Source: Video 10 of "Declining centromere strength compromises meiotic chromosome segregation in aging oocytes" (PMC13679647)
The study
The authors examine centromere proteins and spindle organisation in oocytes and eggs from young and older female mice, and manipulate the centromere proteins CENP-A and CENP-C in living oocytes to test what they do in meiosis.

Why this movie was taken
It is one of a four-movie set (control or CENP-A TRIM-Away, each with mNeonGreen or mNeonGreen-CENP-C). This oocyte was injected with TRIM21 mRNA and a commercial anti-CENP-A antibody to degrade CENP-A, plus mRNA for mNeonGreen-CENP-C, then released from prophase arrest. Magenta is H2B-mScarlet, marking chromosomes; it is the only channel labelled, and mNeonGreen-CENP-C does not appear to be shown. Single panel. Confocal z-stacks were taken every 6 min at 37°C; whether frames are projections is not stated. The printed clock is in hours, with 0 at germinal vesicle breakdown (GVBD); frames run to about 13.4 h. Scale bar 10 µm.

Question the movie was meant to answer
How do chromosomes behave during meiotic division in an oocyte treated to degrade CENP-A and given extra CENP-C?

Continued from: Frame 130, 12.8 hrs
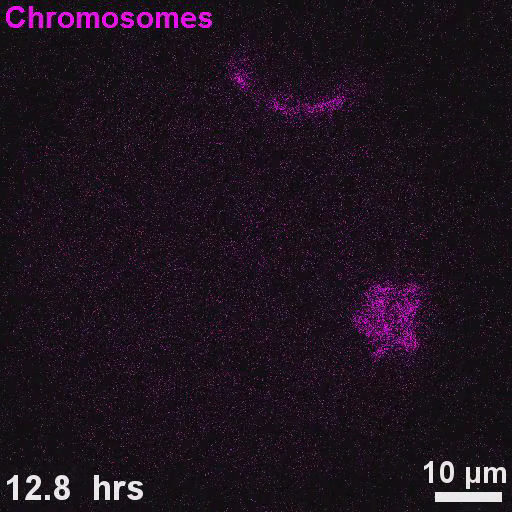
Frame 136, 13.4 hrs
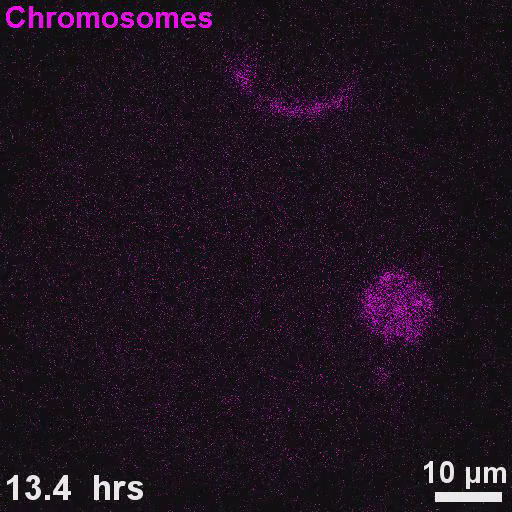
The egg ends the movie probably still arrested at metaphase II, having pulled most of its chromosomes into their most compact, even arrangement while one small piece of chromatin left the group. The notched, lobed cluster filled in by 13.1 h and became a round disc about 10–11 µm across by 13.2 h, which fits a plate seen roughly face-on. Chromatin decondensing into a nucleus could also look smooth, and anaphase II along the depth axis could be hidden, but neither is shown.

The small body appeared at 13.2 h about 8 µm from the disc's centre, on the side away from the partner set, and has stayed about 10–11 µm out since 13.3 h. It is probably a chromosome or chromatid with unstable attachment, though it could have come into focus.

The presumed polar body arc is little changed. Overall, this oocyte segregated chromosomes in meiosis I despite scattering and stragglers; linking those faults to CENP-A or CENP-C needs the companion movies.

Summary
In a mouse oocyte, microtubules assemble a spindle without centrosomes, and kinetochores built on centromeres attach bivalents so that homologues can part in meiosis I. CENP-A and CENP-C help build that link; here only chromatin (H2B-mScarlet) is visible, so spindle and centromere events are inferred. The bivalents condensed after GVBD and scattered over roughly 56 µm by 1.6 h. Most collapsed into one mass between 2.7 and 3.0 h, and stragglers joined individually until 4.4 h. The mass narrowed to a band by 4.7–4.9 h while moving from about 5 µm to 26 µm off the cell's centre by 5.3 h, probably as its spindle migrated to the cortex. It opened at 5.1–5.2 h into parallel bars, probably bivalents under tension. Two sets with nearly equal chromatin signal separated at about 5.5 h and were about 30 µm apart at 5.9 h, when one had passed beyond the oocyte's faint outline, probably into the polar body. The egg's set dispersed again at 6.9–7.1 h, probably entering prometaphase II, and regathered from 7.4 h. It showed no resolved anaphase II, ending as a round disc with one small outlying body, while the partner set, presumably polar body chromatin, spread into a dim arc.

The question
Chromosomes in this oocyte scattered early, regathered unevenly and formed a broad plate, then segregated into two near-equal sets (5.5–5.6 h). No bridge or laggard was resolved during anaphase, though a strand briefly joined the sets at 7.0 h. In the egg, chromosomes loosened again (7.1 h) and bodies repeatedly appeared outside the main group (8.3–9.3, 9.7–10.3, 12.4–12.6 and 13.2–13.4 h). In the companion movies, two control oocytes also scattered (to about 40 µm), gathered and divided at 5.9 and 6.3 h. The CENP-A TRIM-Away oocyte without extra CENP-C formed no plate, split at about 6.5 h with chromatin trailing between its sets, and never gathered its egg chromosomes. This oocyte therefore behaved more like the controls, with leftover misalignment in the egg. That fits extra CENP-C restoring much of what CENP-A loss disrupts, but one oocyte per condition cannot prove it. The movie shows neither CENP-A loss, CENP-C loading, chromosome counts nor accurate segregation.

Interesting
1. Both divisions began with chromosomes spreading out and then regathering. Companion controls did this too, so it is probably part of building a spindle in these injected oocytes; this one spread about 15 µm farther in meiosis I. I am confident of the dispersal, but not its cause. Tubulin and kinetochore labels in many oocytes of all four conditions would test this.

2. The egg's outlying bodies each carry about 60–80% of an average egg chromosome's signal. They could be small chromosomes with unstable attachments or single chromatids from early loss of sister cohesion; I cannot choose. Centromere-counted spreads would decide, and cold-stable fibre staining would show how they are attached.

3. The final smooth disc could be a face-on metaphase II plate or chromatin decondensing into a nucleus after spontaneous activation. I moderately favour a plate, because ring and lobed forms preceded it and an outlier persists. Lamin and tubulin staining with three-dimensional views would resolve this.

